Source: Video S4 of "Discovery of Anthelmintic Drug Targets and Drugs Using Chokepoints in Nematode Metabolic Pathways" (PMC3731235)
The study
The authors search nematode genomes for metabolic chokepoint enzymes (those that consume a unique substrate or make a unique product), pick existing drug-like compounds predicted to hit them, and test seven of these on C. elegans and on parasitic nematodes.

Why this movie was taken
It belongs to the C. elegans compound screen and shows worms exposed to compound 7, azelaic acid, an acne drug with antimicrobial properties whose listed target is 3-oxo-5-alpha-steroid 4-dehydrogenase. In the screen, about 20 L1 larvae per microtitre well were kept in 50 µl nematode growth medium with 1% E. coli and compound in DMSO (0.078 to 20 ppm tested). Motility was measured by camera at 48 h, when larvae have normally reached about L4, and movement and morphology were checked by eye at 72 h. Control wells had DMSO only (a separate video). Single panel, transmitted light, no fluorescent marker, circular field of view. The dose, exposure time, frame interval and scale of this clip are not stated; no clock or scale bar is visible in the frames supplied.

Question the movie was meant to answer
How do the worms move, and what do they look like, after exposure to this compound?

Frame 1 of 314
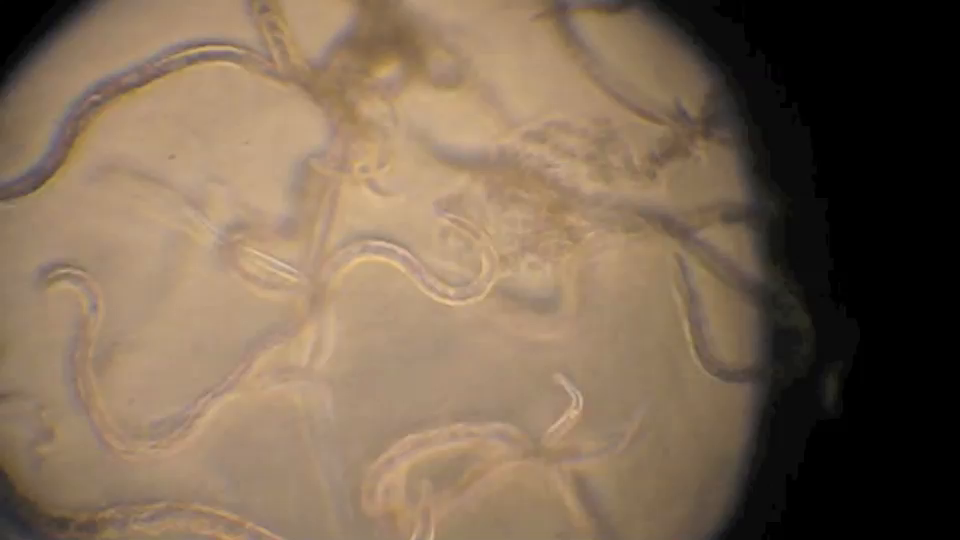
These are *C. elegans* in liquid culture with bacteria, exposed to azelaic acid. Each worm is a pressurised tube: body-wall muscles run lengthwise under a flexible cuticle, and because internal pressure resists shortening, contraction on one side bends the body. In healthy worms, cholinergic motor neurons excite one side while GABAergic neurons relax the other, and the alternation travels along the body as a swimming wave. Motility therefore reads out nerve, muscle and energy supply together, and body form reports growth and tissue integrity. The screen asks whether the compound, listed against a steroid-reducing enzyme, disturbs either. Worms need dietary sterol for hormones that control development, so slow or stunted growth is one conceivable effect, but motility alone would not identify the target.

At this moment the worms hold C- and S-shaped bends, with several lying across each other or against clumps that are probably bacteria and debris. The sharply focused bodies have smooth, continuous outlines, and the stout worm at the upper left has dense, granular contents, probably including intestine. Widths differ, perhaps through uneven growth, though depth and focus contribute. No in-focus body is obviously ruptured. The curves could be active swimming postures or fixed ones; only later frames can tell.

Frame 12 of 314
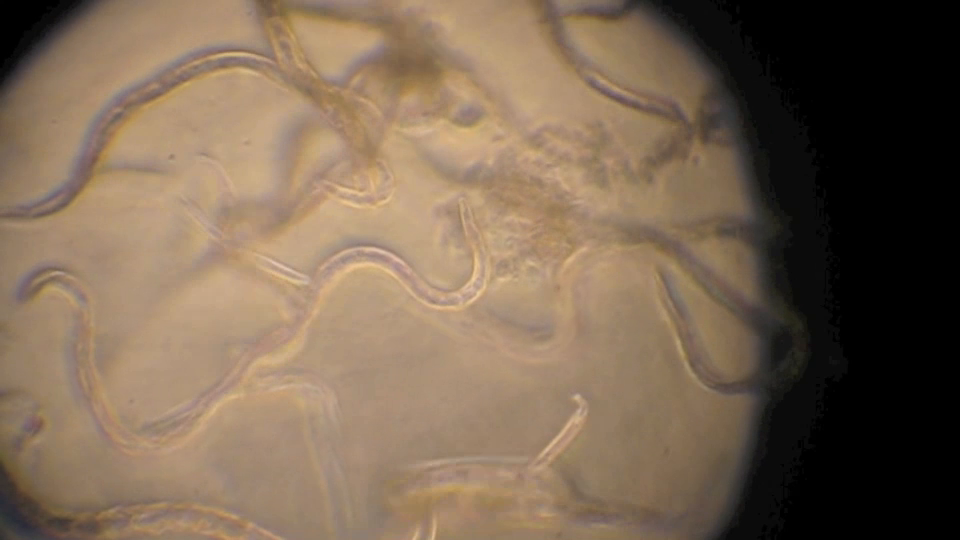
Several worms are actively bending, so their body-wall muscles still contract under this exposure, which answers the question left open about fixed postures. The central worm opens the tight hook at one end into a straighter, upright reach while its middle bends barely shift, suggesting that muscle tension changed mainly near that end. Lower down, a looped worm flattens its arch and partly leaves focus. In the left tangle, a very fine tip, probably a tail, swings and curls. The stout worm at the upper left draws a tapered end into view while largely keeping its curve, as expected if it slides along its own path by passing bends down the body.

Because the clump stays put, drift cannot explain these changes, though touching worms may push one another. The long S-shaped worm moves only slightly at its hooked end. No worm completes a clear swimming cycle here, but without a known frame interval that does not show slowing.

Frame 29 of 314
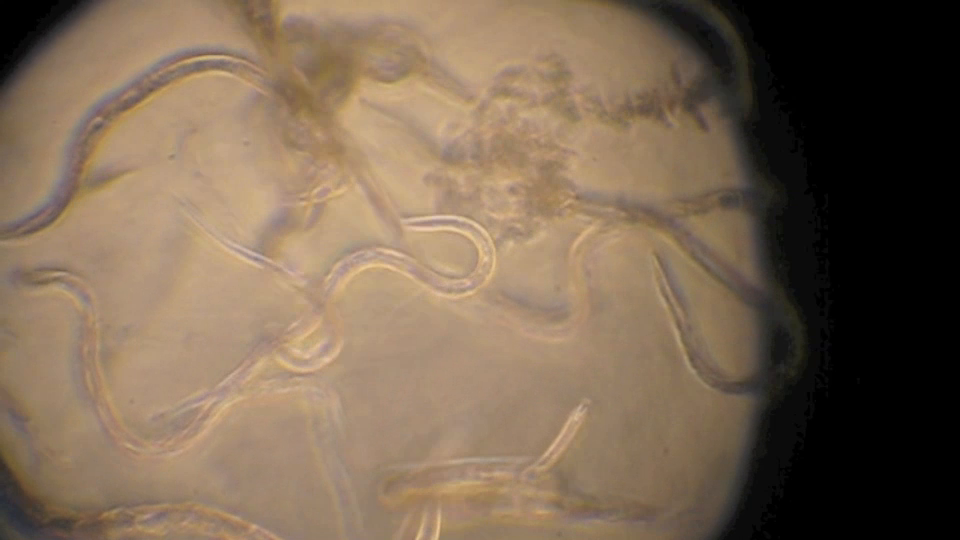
Motor control is clearly working, but worms differ in how much of the body they use. In the central worm, one end bends smoothly from its upright reach into a tight hook, then its tip begins to straighten, while the mid-body curves barely shift. Sustained shortening on one side with relaxation opposite would produce this. If that blunt end is the head, it fits known *C. elegans* head steering, where head muscles are driven partly separately from the body. Further back, probably in the same worm, a second loop forms where it crosses its neighbour.

The worm at the upper right uses much more of its body: it deepens into a U, opens, arches the opposite way and largely leaves view. This reversal is the clearest swimming-like stroke so far. The long S-shaped worm relaxes its hooked end, while the looped worm at the right edge hardly changes.

The clump I called stationary has now shifted, probably pushed by worms, so some displacement may be passive.

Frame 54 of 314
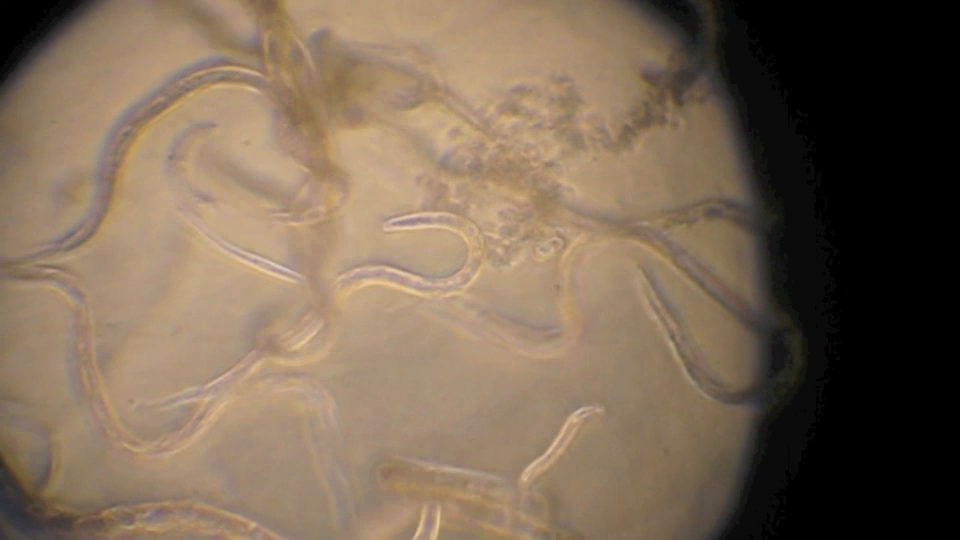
The worms keep generating active bends, most vigorously in slender ends and in the tangle. The probable tail at the left lashes repeatedly, alternating between straighter and curled shapes, while the sharply focused body nearest it stays almost still. If both belong to one worm, motor drive or freedom to move differs along its length; the link passes out of focus, so a second worm is possible. Within the tangle, another body sweeps away from the central worm, showing that crowding has not stopped strong movement.

The central worm tightens, then widens its hook without reversing it, so tension is being adjusted while the same side probably stays shorter. The loop behind it opens or leaves focus late in the interval. The stout worm shifts its curve gradually, and the short exposed end at the bottom bends its tip.

The long S-shaped worm at the left straightens its hooked end until that end runs out of view, while its deep mid-body bend stays put, so it too moves mainly at one end. The right-edge worm largely holds posture. This could reflect quiescence, crowding or impairment; the clip cannot assign it to azelaic acid.

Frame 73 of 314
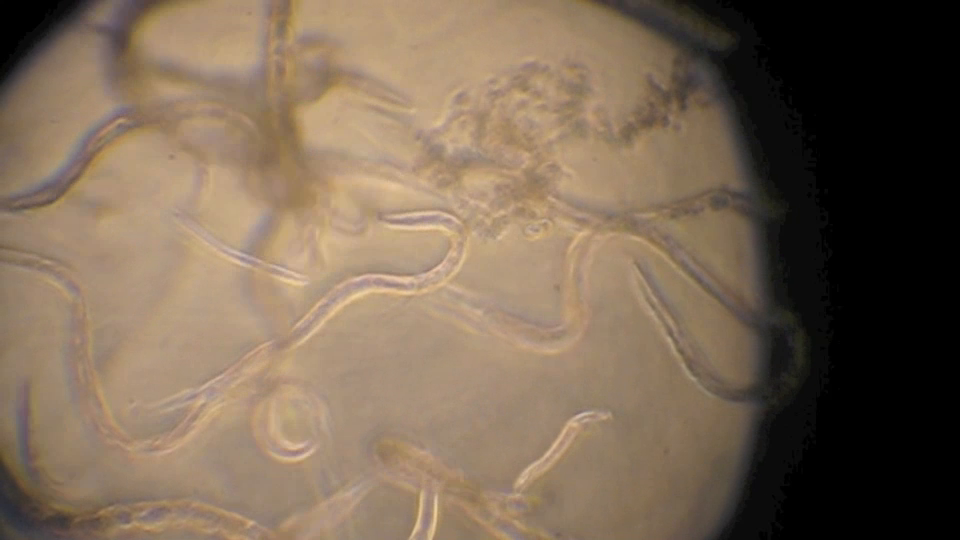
Worms in the tangle are moving whole bodies, so crowding still leaves room for strong contraction. The most telling change is a tight curl below the central worm: a blunt end first points down, then bends round into a deep C, probably by sustained shortening along one side with relaxation opposite. It looks like a closed ring only because a motionless, arched limb of another worm lies just behind it and completes the outline. Deep bends occur in normal *C. elegans* turns and also when motor control is unbalanced; whether this one reopens will help decide.

Because the curling worm draws away from the central worm as it bends, my suggestion that the earlier loop was part of that worm now looks doubtful. The central worm itself straightens behind its hook. Its tip first folds further inward, then swings back until the end lies nearly straight, so this bend is adjustable in both directions.

The stout worm lowers its arch and shifts at both visible ends, which fits active sliding plus pushing by neighbours. The probable tail keeps flexing beside its still segment. The right-edge worm again hardly moves, so the contrast between individuals persists.

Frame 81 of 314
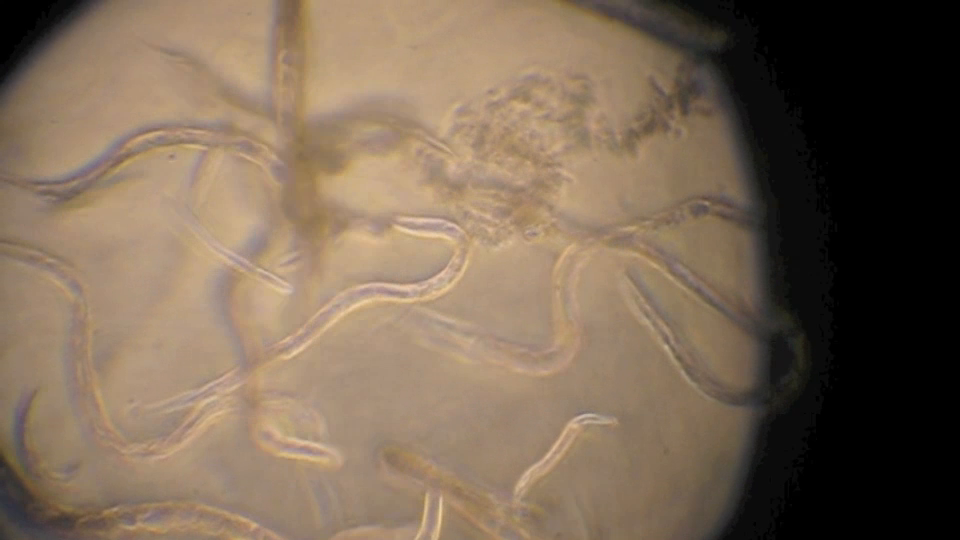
The curled worm can release its bend, answering whether the curl below the central worm would reopen. The end bends slightly further at first, then opens quickly into a hook, and its blunt free end sweeps outward and down more gradually. The muscles on the shortened side have probably relaxed while the opposite side pulled, helped by elastic recoil of the cuticle. That argues against a locked, spastic curl, although one release cannot exclude subtler motor imbalance. Its body now seems to run behind the central worm up to the tangle, so the curl was probably the mobile end of a longer animal.

Another worm in the tangle withdraws a broad loop and leaves a tapered end pointing outward, a whole-body change made despite crowding. The stout worm draws its arch into a longer, shallower curve, consistent with sliding. The probable tail folds sharply beside the still segment, then partly leaves focus. The central worm's hook, the long S-shaped worm at the left and the right-edge worm change little, so activity remains uneven.

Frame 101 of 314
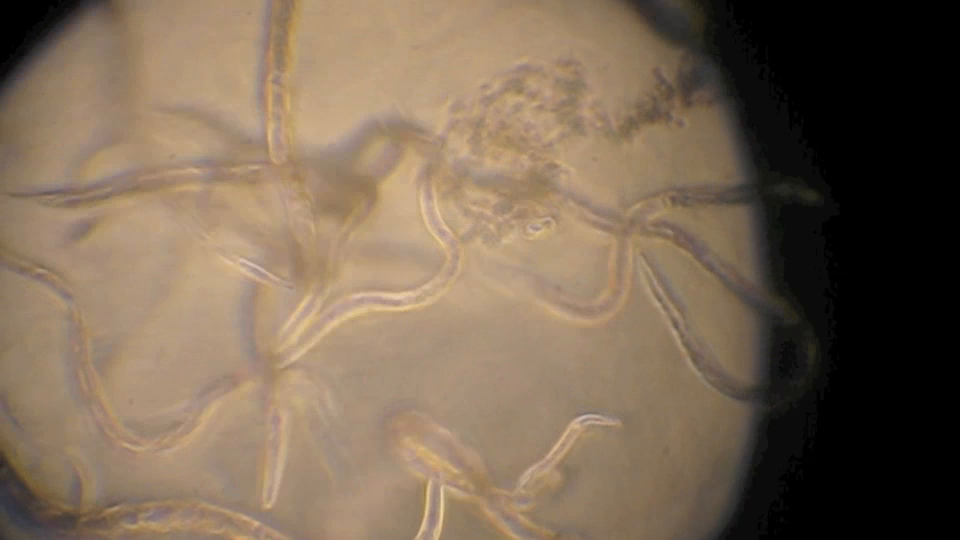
The worms' motor circuits can switch the side that shortens, not just release a bend. The formerly curled worm carries its blunt end quickly from one side of its axis to the other, then swings it more slowly back to nearly straight. That weakens the idea of one-sided muscle tone there and fits opposed muscles taking turns.

The central worm does the same. It opens its long-held hook and swings the end up and out beside the clump, replacing much of the inward fold with a slight bend the other way. A second worm's end meets its tip for a while, so the two look like one continuous body, but they part and leave a clear gap; the tip is a true free end. The central worm's slender opposite end disappears late, through withdrawal or refolding.

Out of the focal plane, probably in the liquid above, another worm sweeps repeatedly through broad, whole-body bends, the most swimming-like activity so far. Freedom from the tangle probably helps, although it also pushes neighbours. The stout worm straightens steadily. The long S-shaped worm and the right-edge worm still change little, so the variation between animals remains unexplained.

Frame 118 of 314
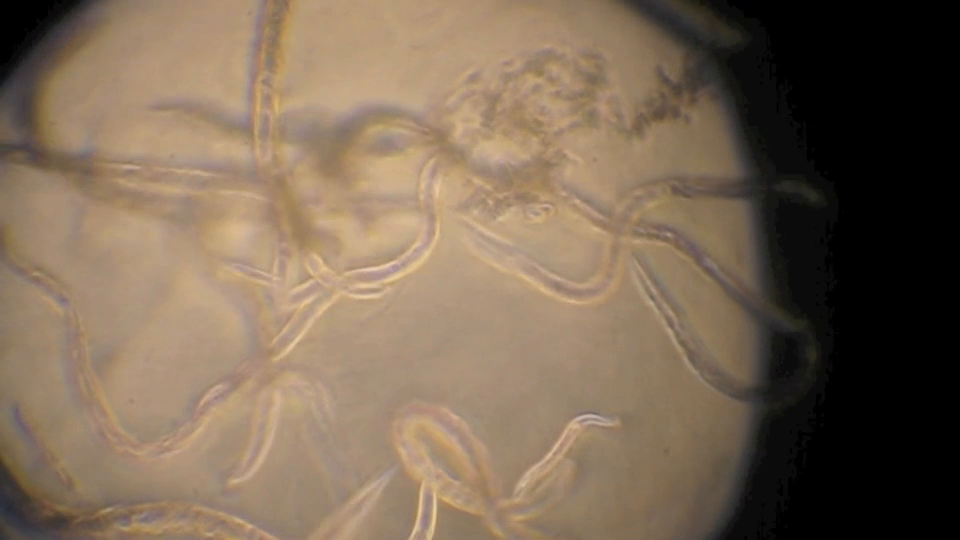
One worm now completes a clear bend reversal along much of its visible body, so its motor system can drive large alternating strokes, not just local flexing. The worm above the focal plane draws itself into a deep, rounded arch, then opens quickly and sweeps down across the stout worm. By the end, its far portion appears to turn up the opposite way. Opposed muscles probably took turns, helped by elastic recoil. The stout worm tilts during this sweep, quite possibly pushed.

Within the tangle, a slender body bows outward, then folds into a small hook against the central worm, which mainly tightens its existing bend. The formerly coiled worm swings its blunt end sideways and curves it gently. The still segment near the probable tail shifts only late, as bodies sweep past, so that may be passive.

The lower loop becomes clearer mainly by entering focus. The S-shaped and right-edge worms barely move, so activity remains uneven, with no evidence of whole-population paralysis.

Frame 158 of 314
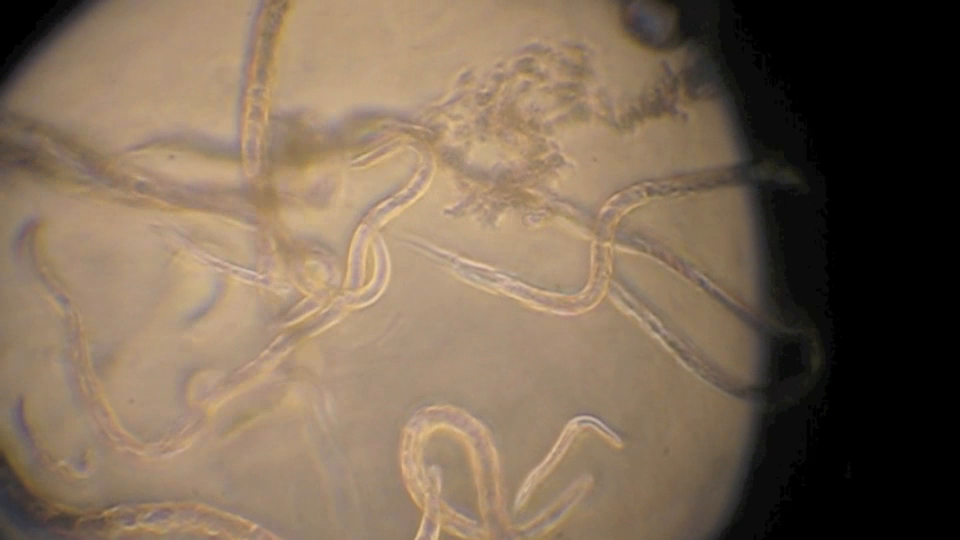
The central worm turns its single broad curve into an S, so its muscles can set opposite bends at different places along the body. Its middle first straightens, then a tapered end emerges beside the clump and folds back into a hook as the lower body bends the other way. This fits coordinated shortening on opposite sides, although the slender loop pressed against it may also be pushing.

Larger strokes continue out of the focal plane: one worm draws up a high arch, flattens it across the stout worm, then arches and flattens again, while another opens and undoes a deep loop in the tangle. These bends release, further weakening the case for sustained spasm.

Quieter animals move mainly at their ends. A second S-shaped worm, the one that crosses the right-edge animal, straightens its slender end toward the tangle, and the long worm at the left swings one end inward, while their mid-bodies change less. The lower loop widens late, a real posture change this time. The right-edge worm slowly straightens its slender limb beneath the S-shaped one, so it is not fixed either; the cause of its slowness is unsettled.

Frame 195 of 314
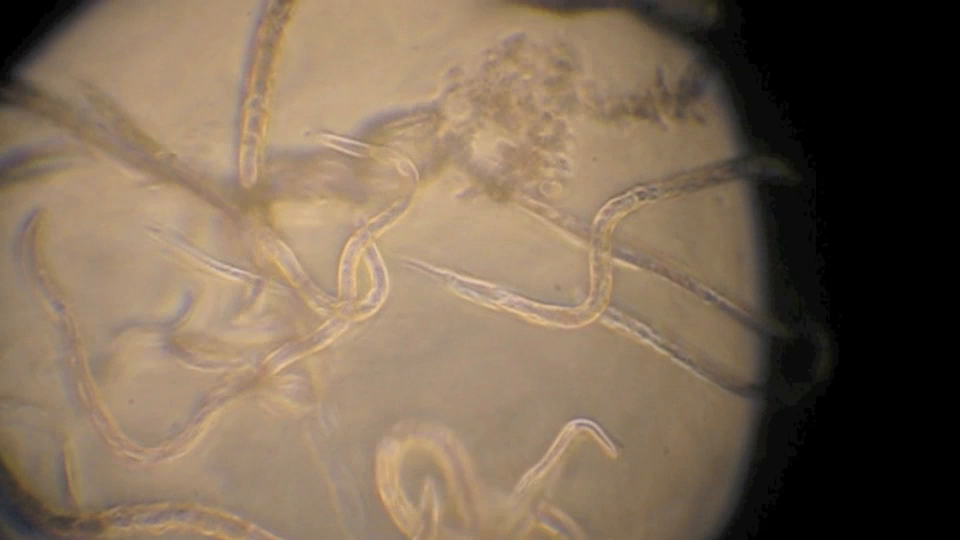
The central worm partly opens the hook beside the clump, so even its tightest local bend is adjustable. The tapered end stays folded for much of the interval, then swings outward until it points away from the clump, though a broad bend remains at its base and the opposing curve below persists. Muscles on the hook's inner side probably relaxed as their opponents pulled, with help from elastic recoil. The clump compacts as bodies move beside it, probably through pushing.

The stout worm's far end slips into view as a fine taper, probably its tail, and shifts toward the tangle by about two body widths while the granular part ahead of it passes in among the other worms. This fits the animal sliding forward through the crowd, although a body lying along it may drag it.

The probable tail on the left keeps switching between bent and nearly straight shapes. At times it crosses the still segment, which favours a separate worm over my earlier one-animal suggestion. A small coil in the tangle gives way late to a longer, straighter body.

The lower loop shifts sideways and loses focus. The S-shaped worm crossing the right-edge animal hardly changes, so activity stays uneven without general paralysis.

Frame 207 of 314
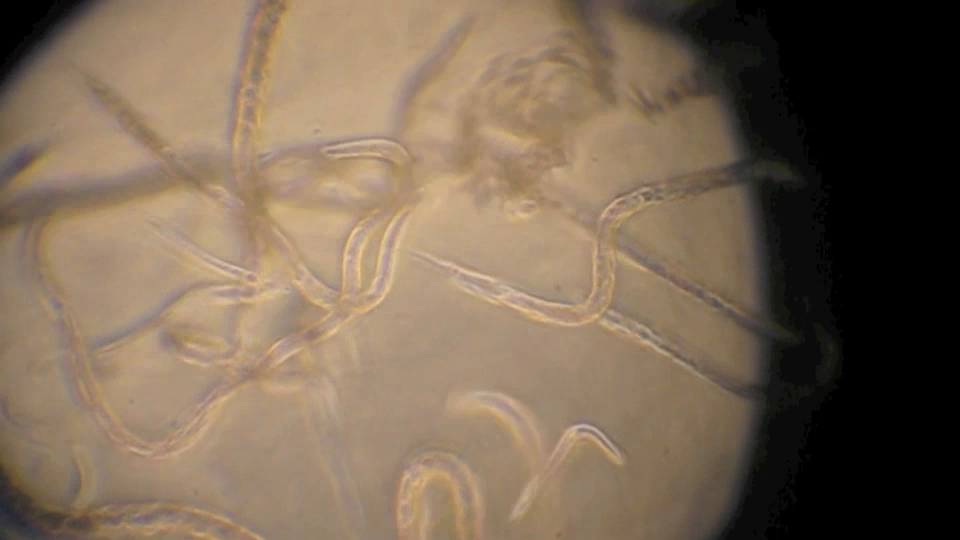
Muscle drive remains strong in the worm out of the focal plane, which bows its body and swings it away from the tapered worm it had been lying along, then across the tangle. Most of that swing comes mid-interval and then slows. The tapered worm, probably the trailing end of the stout one, keeps its direction, so the two were not moving as one. Late on, a dark end rises beside the clump, perhaps the far end of the swinging animal. The clump stretches and deforms as bodies pass, which fits shoving.

The probable tail straightens early, kinks, straightens again and ends in a gentle S, so its opposed muscles still appear to take turns. Against the central worm, the slender loop loses its bow and lies almost parallel to it, while the central worm's tapered end folds back more tightly.

Near the lower loop, another end sweeps up quickly and arches over. The short hooked body beside it and the right-hand animals barely change posture.

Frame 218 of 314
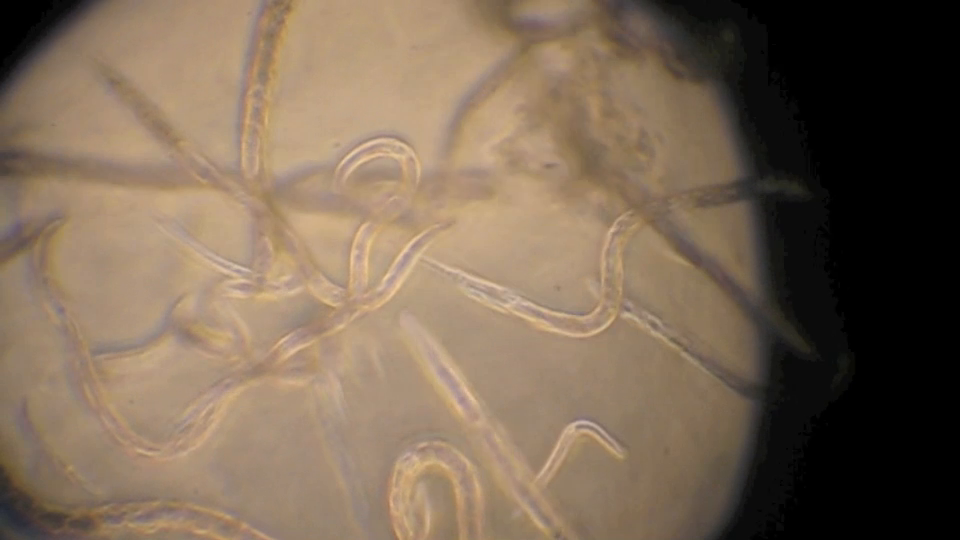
The clearest neuromuscular event is now at the lower edge, where a worm reverses its bend. Its blunt end first broadens its arch over the short hooked body, then flips quickly into the opposite curve and more slowly straightens toward the tangle. Opposed muscles probably exchanged roles, helped by cuticle recoil, so strong alternating drive persists near the quieter animals; the hooked body barely changes.

Against the central worm, the slender body swings outward to expose a tapered tip, so what I called a loop now looks like a free end of a separate animal. Beside it, the central worm's folded end rounds into a deep horseshoe, showing stronger one-sided shortening.

At the clump, a dark body sweeps down across the S-shaped worm that crosses the right-edge animal, late and rapidly, while the clump shears. This S-shaped worm shifts and its lower bend rounds slightly, probably pushed rather than swimming. The probable tail kinks again. Activity remains uneven, without evidence of general paralysis.

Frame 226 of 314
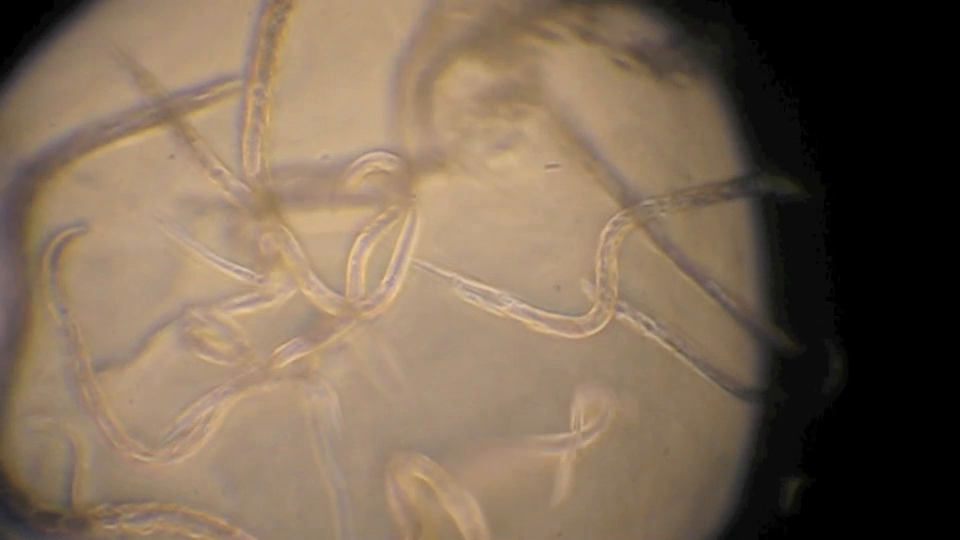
Large neuromuscular strokes continue in several worms at once, and the lower worm reverses again, supporting repeated alternation between its opposed muscles rather than a single recoil. It quickly draws its blunt end back from the tangle, bends it over, then extends it sideways to the short hooked body. The hooked body keeps its shape until that contact, then shifts and appears looped across its neighbour. Pushing is likely, though its own muscles may respond too.

At the left edge, a dark worm above the focal plane lifts its nearly straight body gradually, then swings rapidly into a broad arch. A similarly broad curve appears abruptly around the clump as the clump is swept aside, again more like shoving than drift.

The slender free end folds back against the central worm, so its outward swing was reversible. The probable tail loses its kink, then regains a slight bend. The S-shaped worm still holds posture, leaving its quietness unexplained despite vigorous neighbours.

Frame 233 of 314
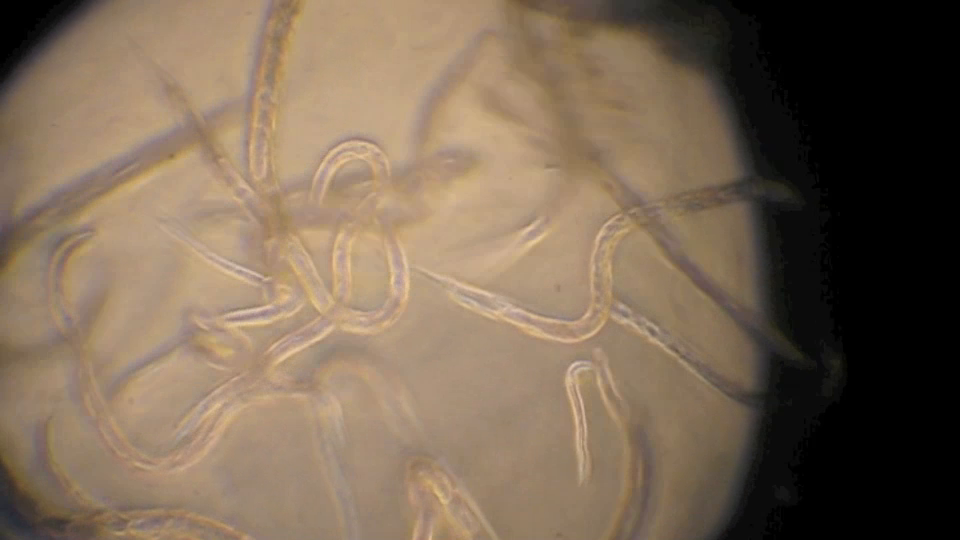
Opposed body-wall muscles keep producing large, reversible bends, and the short hooked body near the lower edge shows itself to be a complete small worm. With both ends now free, it is only about a third as long as the visible part of the S-shaped worm. The lower-edge worm sweeps from one side of it to the other, ending with its own blunt end beside the small worm's tip, so the pair briefly resembles one hairpin. The small worm is swung round and displaced, yet its near right-angle bend is about the same before and after. It was moved rather than swimming, while its own muscle tone or stiffness kept the bend.

At the left, the dark worm out of focus straightens its arch steadily, while a fine end beside the small coil curls upward, then quickly unbends. Neither bend is locked. The space beside the central worm widens as the slender worm's free limb bows away from it, and the central worm's folded end rises into a broader arch, perhaps partly through contact.

Another slender end emerges below the clump and swings rapidly as the clump is smeared aside. The S-shaped worm scarcely changes.

